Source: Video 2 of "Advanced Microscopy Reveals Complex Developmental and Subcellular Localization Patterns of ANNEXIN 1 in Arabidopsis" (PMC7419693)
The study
The authors tag annexin 1 (ANN1), a calcium-dependent phospholipid-binding protein, with GFP under its own promoter (proANN1::ANN1:GFP) and use several kinds of live microscopy to map it in organs, tissues and cells of Arabidopsis thaliana seedlings.

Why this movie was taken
It is part of the basic description of ANN1-GFP in growing primary roots. Three-day-old seedlings, with no stress treatment, grew upright in gelled medium inside a light-sheet microscope. Green is ANN1-GFP, brighter where there is more of it; there is no other marker. Single panel, maximum intensity projection of a Z-stack. It is one of three views aligned along the root's long axis, captioned as proximal to view 1; the match rests on the file number. The root tip points down in the first frame. The printed clock runs from 0.0 to 6.1 h; the methods state 5 min intervals, but 180 frames would imply about 2 min, so the interval is uncertain. Scale bar 50 µm.

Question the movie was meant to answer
Where is ANN1-GFP found in a growing root, and does its level or position differ between cells, root zones or times?

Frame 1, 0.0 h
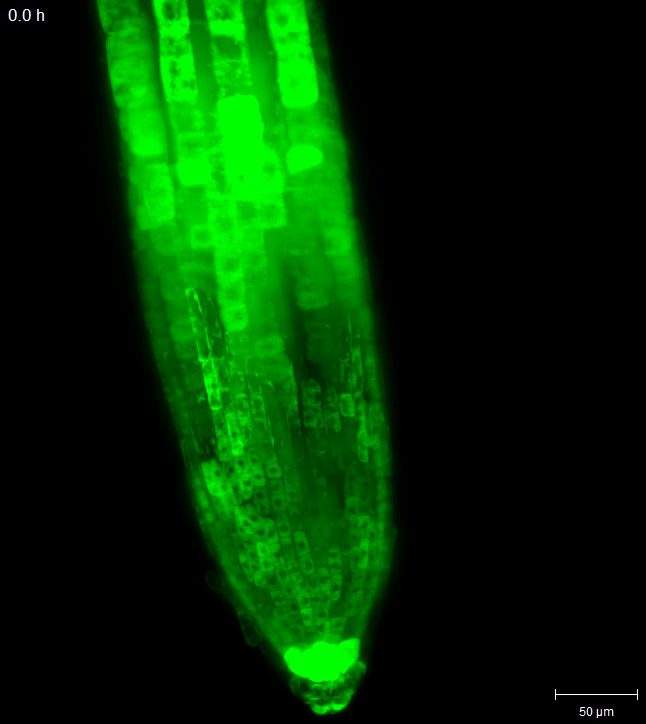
This is a growing Arabidopsis primary root, in which the meristem supplies cells that then elongate in files behind it, while a root cap covers the tip and is renewed as its outer cells are lost. ANN1 can be cytosolic or at the plasma membrane in root cells, where other work places it in calcium entry (PMC7825420). Because the fusion runs on its own promoter, brightness reports how much ANN1 each cell holds, not calcium itself. The movie asks whether that amount or its position changes as unstressed cells move through these zones.

ANN1-GFP is already very uneven. The central cap, probably columella, is saturated, whereas the outermost cap cells keep it in thin peripheral cytoplasm. The small cells seen sharply over the meristem hold it in cytoplasm around dark centres, most likely nuclei. They run in the same files as long, narrow cells with only a thin rim and strands, so most are probably lateral root cap at successive ages, with the epidermal meristem beneath. Further from the tip, where cells enlarge, some are saturated beside dimmer neighbours. This rise is exaggerated because signal weakens toward the tipward edge of the field; mid-field in the companion view of this root, the same cap cells look bright. Higher still, bright files alternate with dim ones, suggesting epidermal hair and non-hair identities, though the projection merges depths and cannot settle this.

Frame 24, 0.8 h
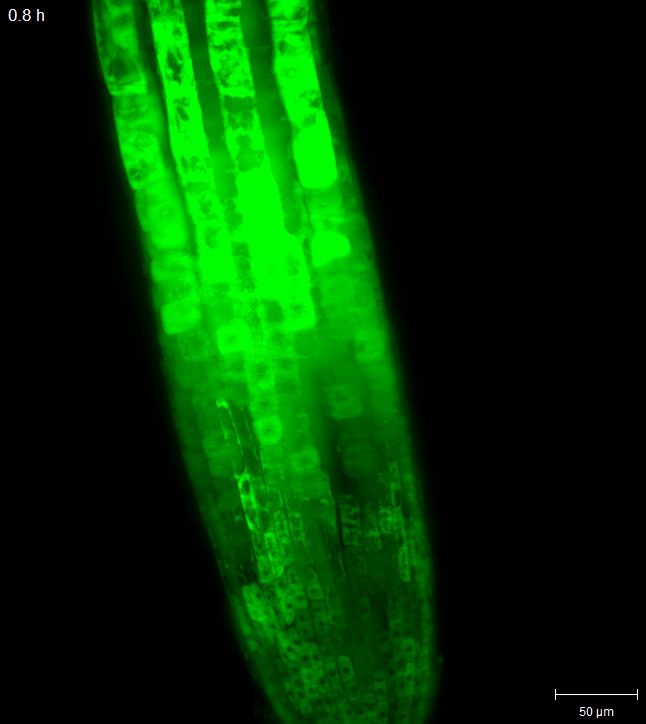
Rapid cell elongation is driving the root tip forward. Cells near the tip advance about 80 µm, while cells at the old end of the field advance less than half as far. Drift would carry every cell equally, so the difference shows that the tissue between them is lengthening; because even the oldest cells in view still move at about 45 µm/h, further growth must come from older cells beyond the field. The resulting tip speed, just over 100 µm/h, is reasonable for a young root and fits the printed clock better than 5 min intervals. The columella leaves the field by about 0.5 h, so its ANN1 can no longer be followed here.

Some cells just behind the meristem become modestly brighter as they enlarge, while others beside them hold steady or fade slightly. ANN1 may therefore build up in particular cells at the onset of elongation, although changing light-sheet depth could contribute. In the older bright files, previously more uniform cells now show dark gaps between ANN1-rich strands, probably because expanding vacuoles squeeze cytoplasm to the edges and into bridges. Alternating bright and dim files persist, so cells keep their differences while growing.

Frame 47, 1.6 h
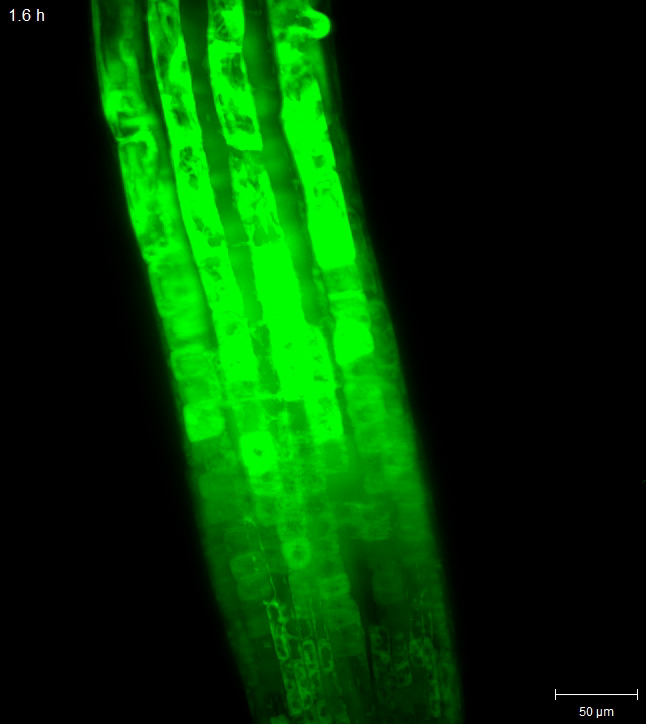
A hair cell is now beginning tip growth: by about 1.3 h a rounded, ANN1-rich bulge projects from one bright file at the old end of the field, and it stands out further by 1.6 h. That supports bright files as hair-forming epidermis and dim ones as probable non-hair files. Hair cells already have denser, less vacuolated cytoplasm in other work (PMC4688357), so their brightness need not mean stronger expression. Signal in the bulge shows that ANN1 enters the young hair, but saturation hides any enrichment at its tip.

Elongation continues: cells near the meristem advance nearly 80 µm and older bright cells 30 to 50 µm, while one saturated cell lengthens by roughly a quarter. Cells entering elongation keep their rank, the brightest staying near saturation and dimmer neighbours flat or slightly fading, so these differences were set earlier rather than by steady accumulation now.

A long, thin probable lateral root cap cell loses most of its sharp ANN1 outline, steeply between about 0.9 and 1.2 h, while the next cell in its file stays crisp at first. Loss of focus should have affected both together, so this is probably the programmed death that removes such cells at the edge of the meristem (PMC11556792).

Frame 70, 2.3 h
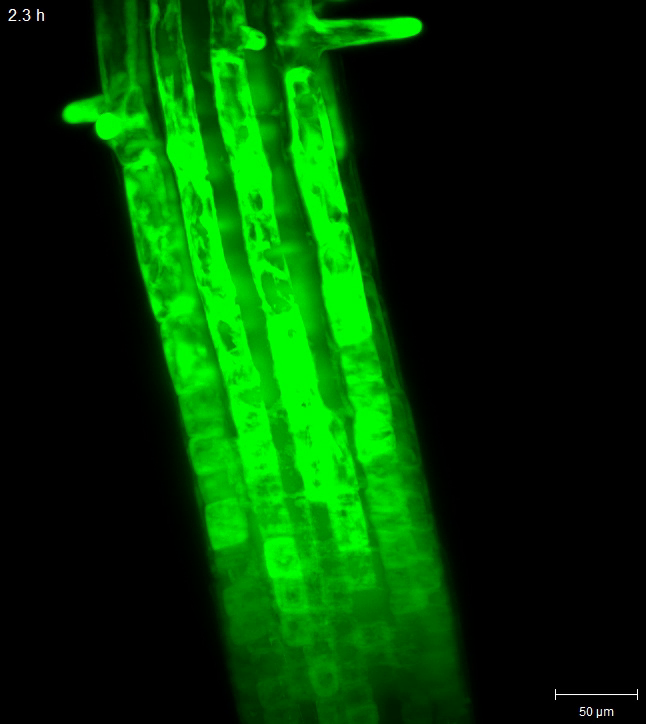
Hair-forming epidermal cells have now switched on tip growth at several sites. The first hair extends by about 55 µm, averaging 1.2 µm/min, close to the wild-type mean reported elsewhere (PMC3792037); it accelerates from about 0.9 to 1.4 µm/min as it grows. ANN1 fills its dome, while dark gaps farther back probably mark vacuole entering the shank. Dense tip cytoplasm could explain this, so specific apical recruitment remains unproven.

Three younger hairs emerge. One comes from a bright central file; the other two sit side by side on the opposite flank, where overlapping cells hide which file each belongs to. Where cell boundaries are clear, hairs arise near the tipward end of their cells, the known polar site. This strengthens the hair-file identification.

The growth zone has moved on with the tip: tissue at the old end of the field, which first advanced at about 45 µm/h, is now almost still, and the first hair's base hardly moves while cells entering elongation advance about 64 µm. Current growth therefore arises almost entirely between them, and hairs appear where elongation has nearly ended.

Several bright elongating cells become more mottled, as expected from vacuole expansion. Cells nearing the tipward edge also dim, but mostly because the imaging is weaker there.

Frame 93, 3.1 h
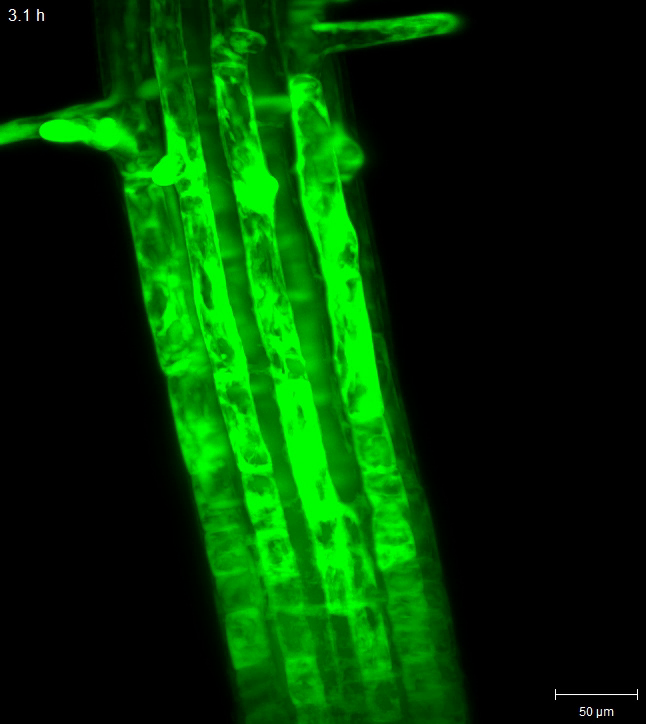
Hair initiation is moving tipward as successive epidermal cells finish elongating. Three younger cells raise new bulges: one in a bright file by about 2.4 h, another in the central bright file by about 2.8 h, and a fainter dome on the flank that is clear by 2.8 h. The faint dome lies partly behind the edge of the bright flank file, so it probably belongs to a deeper cell. In the two clearest, saturated cytoplasm gathers at the bulge while dark, probably vacuolar gaps open elsewhere in the cell, so ANN1 may simply accumulate with cytoplasm at the growth site.

The older hairs diverge. One on the opposite flank grows at about 1.3 µm/min and leaves the field by about 2.8 h, while a nearby bulge becomes a hair about 33 µm longer. The first hair adds about 20 µm by 2.7 h and then shows no further length, as its dense ANN1-filled dome gives way to a rim. Vacuole entering the tip as growth stops would explain this, but its visible end also blurs, so the hair may have turned out of the imaged depth. A blurred rod, probably another out-of-focus hair, begins to lengthen across a dim file.

Cells near the meristem edge advance about 70 µm while older cells barely move, so elongation continues between them.

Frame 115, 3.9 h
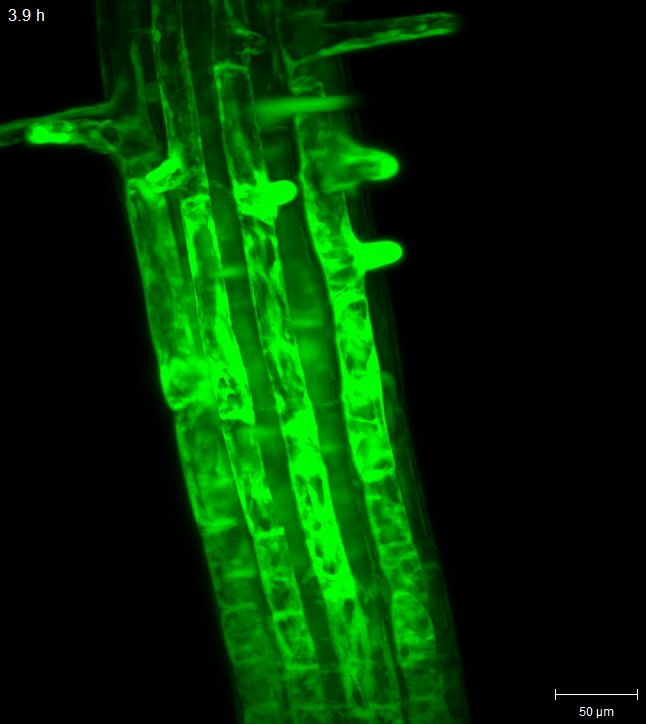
A hair cell is now passing from bulge formation to tip growth. It belongs to the bright flank file; its outer wall swells from about 3.3 h, forms a dome by 3.5 h, then extends at about 1 µm/min to roughly 25 µm by 3.9 h. The fainter bulge on the same flank, probably from an overlapping deeper cell, also becomes a short hair, extending about 22 µm. The new hair stays saturated with ANN1 while dark, probably vacuolar gaps open in its cell body, again suggesting that ANN1 follows cytoplasm to the growth site.

On the opposite flank, a dense ANN1-rich plug shifts outward along a hair as dark gaps open at its base, as expected if vacuole enters behind the cytoplasm. The first hair shows no further length and dims; arrest and growth out of the imaged depth look alike here.

Two saturated elongating cells lengthen by roughly a quarter to a third while becoming mottled, supporting vacuole expansion and dilution over simple ANN1 accumulation, though depth may contribute. No sharp hair arises from a dim file. The blurred rod over one of them lengthens past the flank of the root, so it is probably a growing hair at another depth, and its own file cannot be identified.

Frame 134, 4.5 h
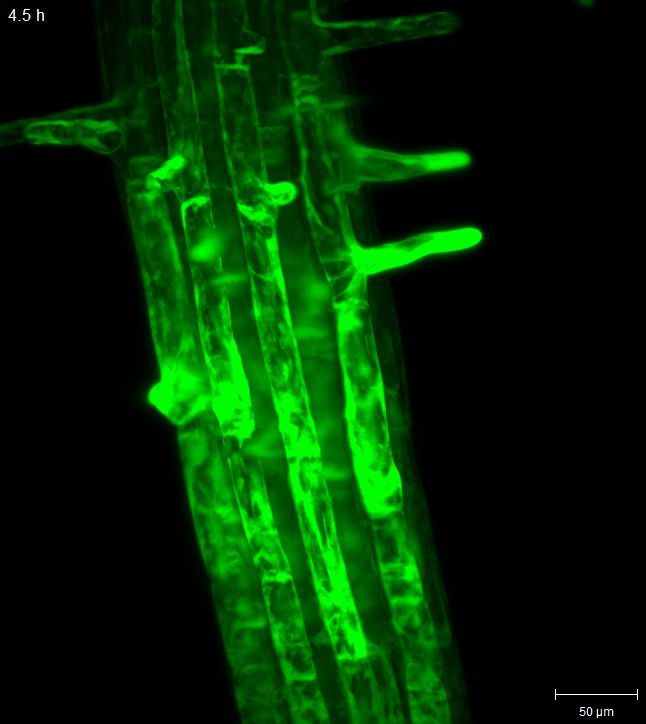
Hair cells are committing their cytoplasm to the growing tip as vacuoles take over behind it. The newest flank hair adds nearly 50 µm, about 1.3 µm/min, and its neighbour about 44 µm. As the first grows, its cell body clears until only thin ANN1-containing strands converge on the hair base, which looks like streaming routes across a large vacuole. In the neighbour, ANN1 narrows to a dense apical zone ahead of a dim shank. Both fit ANN1 following cytoplasm, although apical recruitment remains possible.

On the opposite flank, another ANN1-rich cell raises a bulge from about 4.3 h near its tipward end. ANN1 also concentrates at the tipward ends of two elongating cells not yet bulging, perhaps because cytoplasm gathers there before initiation. Clearly bounded cells still lengthen by about 15–25%.

The older opposite hair's dense plug gives way to a rim and dark gaps. The central short hair gains no visible length, but growth toward the viewer would be hidden.

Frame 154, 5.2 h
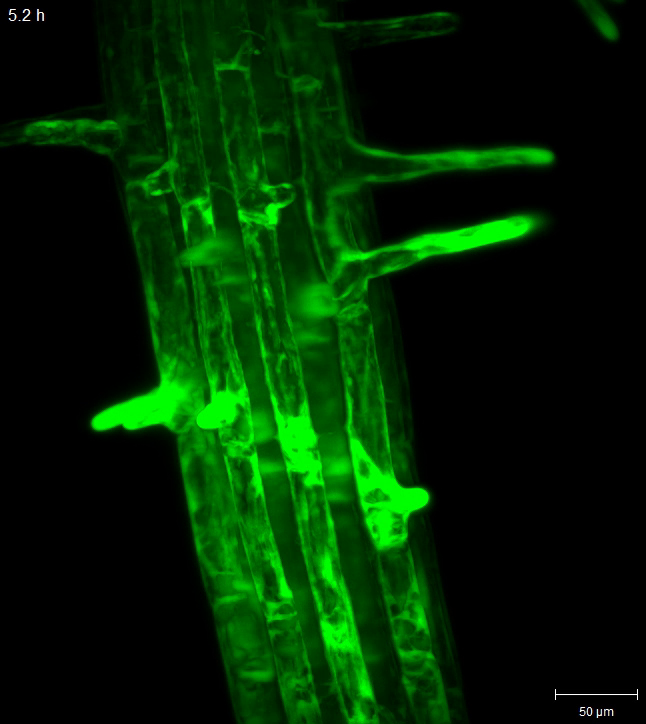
The hair-initiation wave reaches two more epidermal cells, and both had already gathered ANN1 at their tipward ends before any bulge showed. The flank cell swells from about 4.7 h, the neighbouring file's cell by about 4.8 h, supporting the idea that cytoplasm collects at the site first. The flank cell still lengthens by about 12% while bulging, so the two growth modes overlap. Its rear clears to a thin rim mostly after 5 h, as expected if vacuole fills behind. A central-file cell now holds a similar dense tipward patch, perhaps next to initiate.

The opposite flank's bulge becomes a hair, adding nearly 40 µm. From about 5.0 h a second ANN1-filled lobe trails just behind its tip and advances with it, probably a second hair from an overlapping cell. The upper established hair adds about 50 µm, roughly 1.2 µm/min, with ANN1 brightest near its tip. The lower one adds about 32 µm and then stops advancing at about 5.1 h as its tip blurs, so it may be leaving the imaged depth rather than arresting.

Two short hairs lose their ANN1-rich fill without visibly lengthening, suggesting early arrest, though growth toward the viewer could be hidden.

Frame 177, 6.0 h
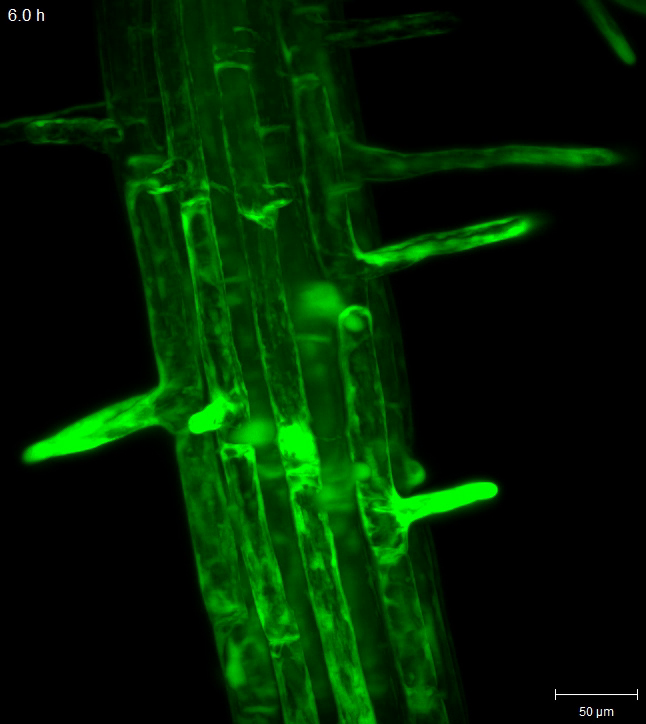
The newest flank hair cell has passed from bulging to sustained tip growth, taking most of its dense cytoplasm with it. The hair adds about 41 µm, near 0.9 µm/min and slightly faster in the second half. ANN1 still saturates it, while the cell body clears to a rim and strands converging on the hair base. This repeats the earlier flank hair, so ANN1 redistribution again fits cytoplasm moving ahead of an expanding vacuole.

The opposite flank hair adds about 44 µm as dark gaps open in its shank, with the second lobe still following its tip. The upper established hair adds about 36 µm by 5.8 h, then stops advancing visibly as its bright tip dims and blurs. The lower one shows no visible extension and its fill becomes a rim. Both could be arresting, but their blurred ends may be outside the imaged depth.

The central cell's tipward ANN1 patch compacts without a visible bulge, though one facing the viewer would be hidden. A faint new bulge emerges beside the newest hair from about 5.5 h, probably from a deeper file. A blurred mass over a dim file also draws out into a point, perhaps another hair out of focus. Tipward, one bright cell still lengthens by about 15%.

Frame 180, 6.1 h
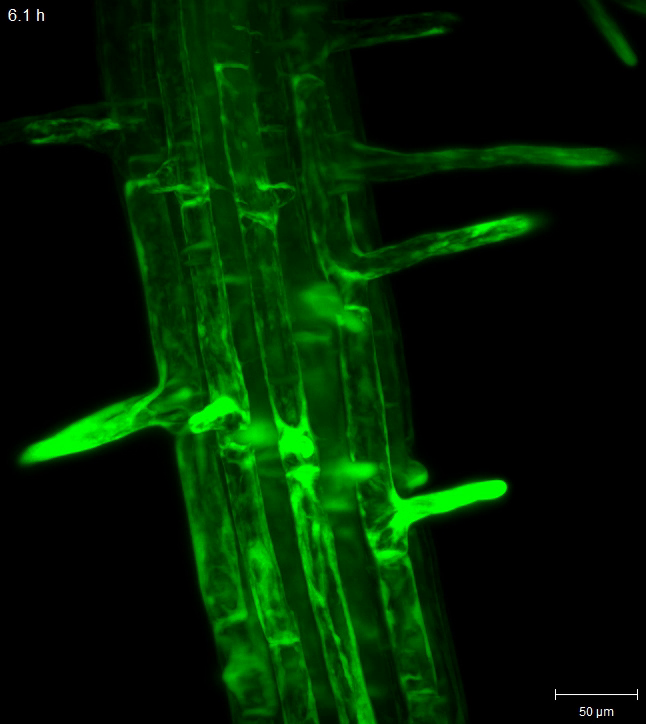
Hair cells keep rearranging their cytoplasm during these last few minutes, while one hair keeps growing steadily. The newest flank hair gains about 6 µm, still near 1 µm/min and filled with ANN1, but the opposite one gains only about 3 µm, so it may be slowing. The two older hairs, whose visible ends had already stopped advancing, show no measurable extension; their blurred tips leave open whether they have arrested or lie outside the imaged depth.

The central cell's tipward ANN1 patch becomes a compact, rounded mass with a smooth concave rear edge, as if a vacuole were pressing on cytoplasm held at the presumed hair site. It could also be a bulge facing the viewer. In the neighbouring file, dark gaps open at the base of the short hair while its outer part stays dense. Strands in the flank cell body change shape within minutes, consistent with streaming.

Overall, ANN1 differs lastingly between files and shifts within hair cells mostly as cytoplasm would; without a cytosolic reference, specific recruitment to the tip remains untested.

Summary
Cells leave the meristem, elongate in files and, in hair files, put out hairs by tip growth. At 0.0 h ANN1-GFP saturates the central root cap, probably columella, and fills cytoplasm in small cells over the meristem, most of them probably lateral root cap. Some cells beginning to enlarge are saturated beside dimmer neighbours. Elongation carries the tip forward at just over 100 µm/h and the columella out of the field by 0.5 h, so later frames follow progressively older tissue. A lateral root cap cell abruptly loses its ANN1 at about 0.9 to 1.2 h, probably by programmed death. Elongating cells become mottled as vacuoles probably expand, while bright and dim files persist. The first bulge appears by about 1.3 h. Initiation then moves tipward until about 5.5 h, the sharpest hairs arising from bright files, often near the tipward ends of cells; others overlap or are out of focus and cannot be assigned. Growing hairs extend at roughly 1 µm/min and hold dense ANN1-rich cytoplasm while their cell bodies clear to rims and strands. Several older hairs lose this fill as their visible ends stop advancing. By 6.1 h most older cell bodies are dim, probably from vacuole expansion and dilution. Depth could contribute; bleaching is a less likely main cause, because cells followed mid-field in the companion view hold their brightness for over an hour.

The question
The movie answers this partly. ANN1-GFP occurs in cap, elongating epidermis and root hairs, and probably in the epidermal meristem, at very different levels. The 0.0 h frame shows the zonal pattern but exaggerates the rise into the elongation zone, because signal weakens toward the tipward edge of the field; the companion view of the same root shows bright cap cells over the meristem and a saturated columella for about three hours. Frames at 1.6 h and 3.9 h show lasting differences between probable hair and non-hair files, which may partly reflect the denser cytoplasm of hair cells (PMC4688357). Frames from 2.3 to 6.1 h show cytoplasmic ANN1 concentrating at hair sites and in growing hairs, then thinning in older ones. Saturation hides differences among the brightest cells, and the projection merges depths, so inner tissues and membrane binding remain unresolved. Nothing here reports calcium or tests what ANN1 does.

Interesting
First, ANN1 gathers at the tipward ends of some hair-file cells before a bulge is visible (4.5–5.2 h). It could mark the initiation site or simply follow cytoplasm; in other work a soluble red protein also peaks just behind the tip of growing hairs (PMC3792037). I am fairly sure of the timing, not of recruitment. Co-imaging free cytosolic RFP and an early site marker such as a ROP GTPase would separate these.

Second, neighbouring cells entering elongation differ sharply in ANN1 (0.0–1.6 h). A few brighten modestly by 0.8 h, after which the ranking mostly holds, so the differences seem set early. This could reflect different expression or different timing of maturation. The differences look real, but their cause is uncertain. An unsaturated ratio to a reference protein, with a nuclear transcriptional reporter and cell-fate marker, would test it.

Third, several hairs lose dense ANN1 as visible lengthening ceases: short ones between about 3.9 and 5.2 h, longer ones at about 2.7, 5.1 and 5.8 h. This could be early arrest, since wild-type hairs elsewhere grow for up to about 6 h (PMC3792037), or tips leaving the imaged depth. Confidence in arrest is low, because the ends of the longer hairs blur and growth toward the viewer is hidden. Three-dimensional tracking with calcium and vacuole markers, and comparison with *ann1* mutants, could show whether cytoplasm loss precedes arrest and whether ANN1 matters.

